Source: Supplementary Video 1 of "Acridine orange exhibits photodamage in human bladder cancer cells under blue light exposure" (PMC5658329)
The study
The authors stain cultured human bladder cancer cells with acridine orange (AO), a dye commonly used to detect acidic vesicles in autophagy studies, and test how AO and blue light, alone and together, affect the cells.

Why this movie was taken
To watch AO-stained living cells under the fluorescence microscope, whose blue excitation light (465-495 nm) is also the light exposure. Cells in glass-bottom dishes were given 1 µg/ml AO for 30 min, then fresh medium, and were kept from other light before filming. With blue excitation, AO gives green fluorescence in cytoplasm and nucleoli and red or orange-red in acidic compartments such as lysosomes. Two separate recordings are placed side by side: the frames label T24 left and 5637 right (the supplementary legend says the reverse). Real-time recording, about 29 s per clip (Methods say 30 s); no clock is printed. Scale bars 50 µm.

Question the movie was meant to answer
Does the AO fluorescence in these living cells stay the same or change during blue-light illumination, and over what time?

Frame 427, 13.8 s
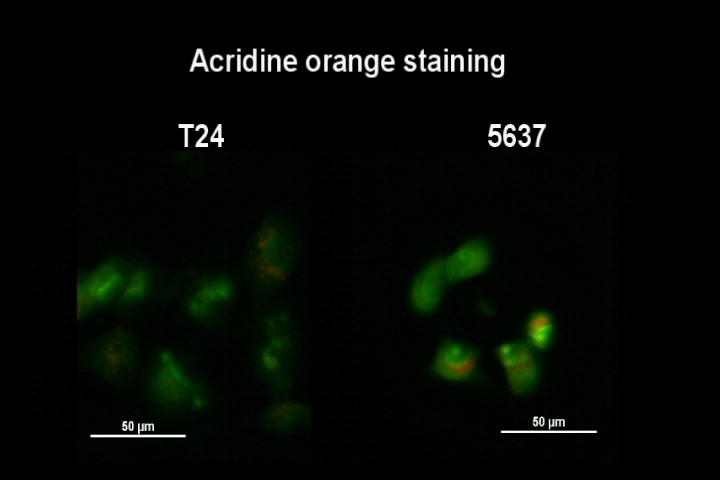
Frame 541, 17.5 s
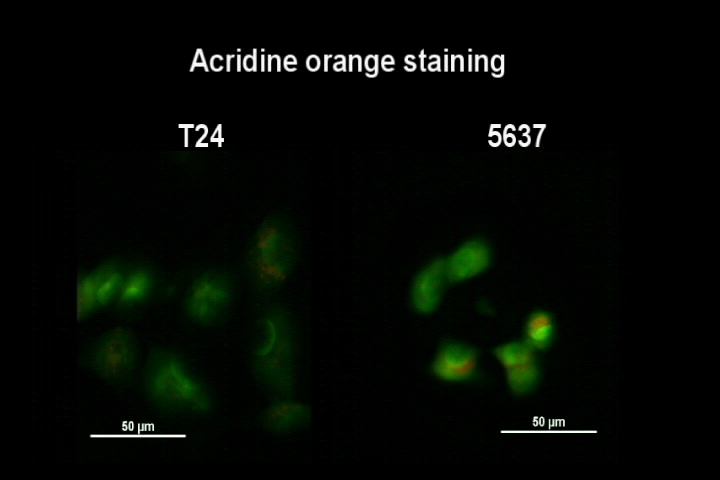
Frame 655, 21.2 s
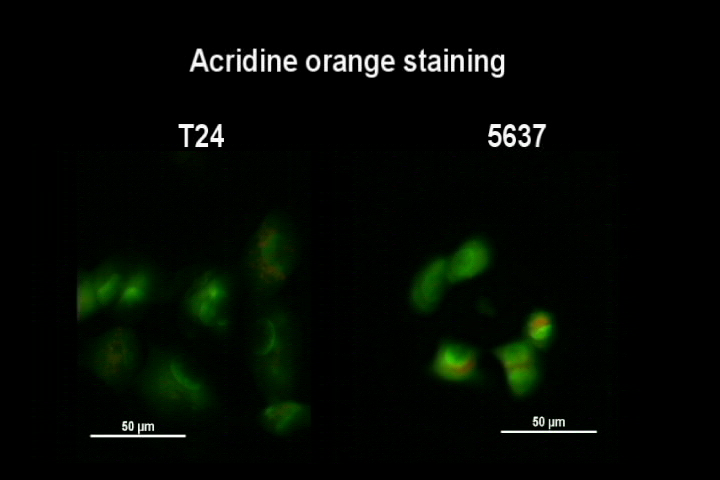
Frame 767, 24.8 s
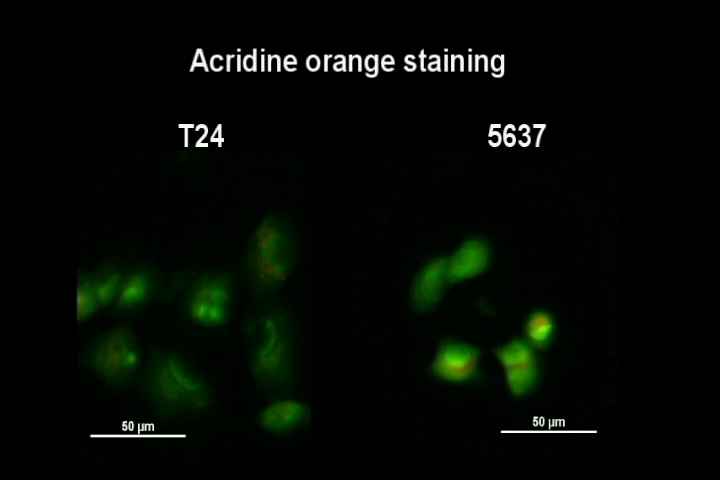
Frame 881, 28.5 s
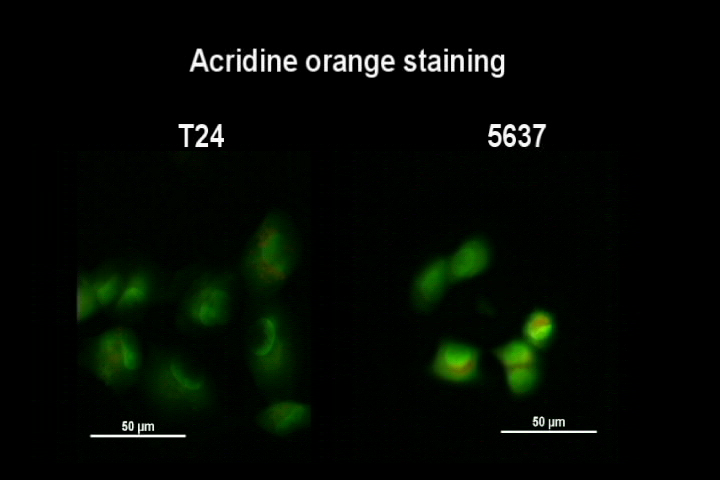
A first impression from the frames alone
One-sided arcs form only on the nuclear margin facing the vesicles, one of them before any bright flash. Frames: a faint arc is visible by 11.6-12.4 s in the right-edge cell, before its flares at about 13 s, and it strengthens to the end. The lower cell carries a similar curved line from about 14 s. Each is convex toward its vesicle cluster, and no full nuclear ring appears. Inference: silent leakage may feed a nearby binding surface, the nuclear envelope may be damaged only where reactive oxygen is produced, or the nucleus may be indented by swelling vesicles. Recurrence in several cells argues against a chance fold. AO is normally read as cytoplasm, nucleus or acidic vesicle, so this fourth location is not explained by the background.

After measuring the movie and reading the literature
Leaked dye refills nuclei from one side
Under blue light, acridine orange in six T24-labelled cells of one recording first fades and then returns to each nucleus mainly on the side facing the dye-filled acidic vesicles, as a thin glowing crescent in two of them.

What cannot be settled comes first. The movie has no nuclear-envelope marker, z-stack, light-off period or second dye, and no other movie of the paper carries AO fluorescence. Binding site, leak mechanism and damage are therefore inferred. The pattern itself is measured, in one recording.

Blue light first removes most of the green in the T24-labelled panel: nuclear signal falls with an e-fold of 2.1-2.4 s in both arc cells, reaching a minimum at about 6-10 s. What returns differs from what was lost. In 2 of 6 measured nuclei it is a thin crescent. Overlaid on the frame-5 nuclear outline, the crescent follows the old boundary from the inside, peaking about 1 um in. The opposite rim stays dark, 14 against 52 and 12 against 74 grey levels at frame 541, although both sides were equal at the start.

In 2 of 2 arc cells the crescent precedes the bright flashes. The right one stands above cytoplasm and core from about 5 s, with its first flash near 13 s; the lower one is weakly present from 6 to 12 s and is briefly masked when flashes begin.

The side is not random. In 6 of 6 nuclei the returning green leans toward the red vesicles, within 27 degrees at frame 885, and this survives jittered outlines and thresholds. The inside signal exceeds the neighbouring cytoplasm in 6 of 6 late and in 5 of 6 earlier; the lower-left nucleus is the exception. Four outlines were hand-drawn, three nuclei had some starting skew, and the right arc is about 30 degrees off. The 5637-labelled cells gave no usable test.

Supply plus capture is likeliest (65%): leaking dye is held by the first nuclear sites it meets. A simple diffusion model reproduces the profile but does not prove it, and the nearly constant width needs a sink. An envelope or ER shell (20%) is not excluded; local chromatin damage (10%) is untested.

Fig. 2 of the source shows the crescents, Fig. 1B does not, and the text mentions only red falling and green rising. The nearest paper opened, PMC10459729, reports light-triggered AO leakage in fibroblasts. Left as new, within a limited open-access search, is the one-sided nuclear refill and its pre-flash start. A deciding test is to switch the light off after the arc appears: captured diffusing dye should spread inward, a shell should not.

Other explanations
1. Dye on the nuclear envelope or perinuclear ER (about 20%). For: thin, sharp outer edge, nearly constant width. Against: peak about 1 um inside the outline, broad caps in other nuclei. The offset is close to outline error, so not excluded.
2. Local chromatin photodamage or relaxation makes the near side bind more (about 10%). For: PMC8616321 argues that relaxed or nicked DNA takes up dye better. Against: nuclei were already stained at frame 1; the near cytoplasm brightens in parallel. No damage marker.
3. Nucleus indented by swelling vesicles, or a fold (about 2%). Against: both arcs keep to the original outline.
4. Optics, out-of-focus light, codec or display scaling (about 2%). Against: absent at frame 1, grows in place, inside peak exceeds adjacent cytoplasm in 6 of 6 late. Stray light may add to the whole-nucleus dipoles.
5. Near side bleaches less (about 1% as sole cause). Against: near rim rises about 6-fold (right) and 3.6-fold (lower) after its minimum; may contribute before 7 s.

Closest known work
Nearest opened: PMC10459729 (opened at passages): blue light on AO-stained fibroblasts makes lysosomes leak and green appear at 40-120 s, with released dye said to bind cytoplasmic and nucleolar RNA. Same release; left as new is the one-sided filling of the nucleus from the vesicle side and its rise before visible flashes. I could not see its figure.
PMC5658329 (source, opened): same movie; arcs visible in Fig. 2, not described or measured.
PMC8616321 (opened at passages): AO phototoxicity in HeLa at 5-min cycles, membrane permeability and DNA release, and cites AO-filled lysosomes moving into nuclear invaginations. Slower, no side-facing arc in the passages read.
PMC4284736 (opened at passages): ZnPc nuclear morphology hours later; different.
PMC5780497, PMC3557157 (not opened): bleaching-diffusion methods, analogy only.
Brunk 1997 and Delic 1991: known only through citations.

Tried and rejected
Arc present from frame 1: rejected, rim dipole about 0.01-0.02. Nuclear shift or dent: rejected by overlay. Full ring: no sustained far-side ridge. Outline or threshold choice: jitter test keeps the direction. Bleaching as a necessary cause: model fits without it over 12 s. Failed tests: lower-cell kymograph had missing values, replaced by a check profiles; 5637 test used merged masks. Red-channel arc not used, chroma offset. 179 of 447 sampled steps in the left panel are repeats, so timing is good to 0.1-0.2 s of playback at best.

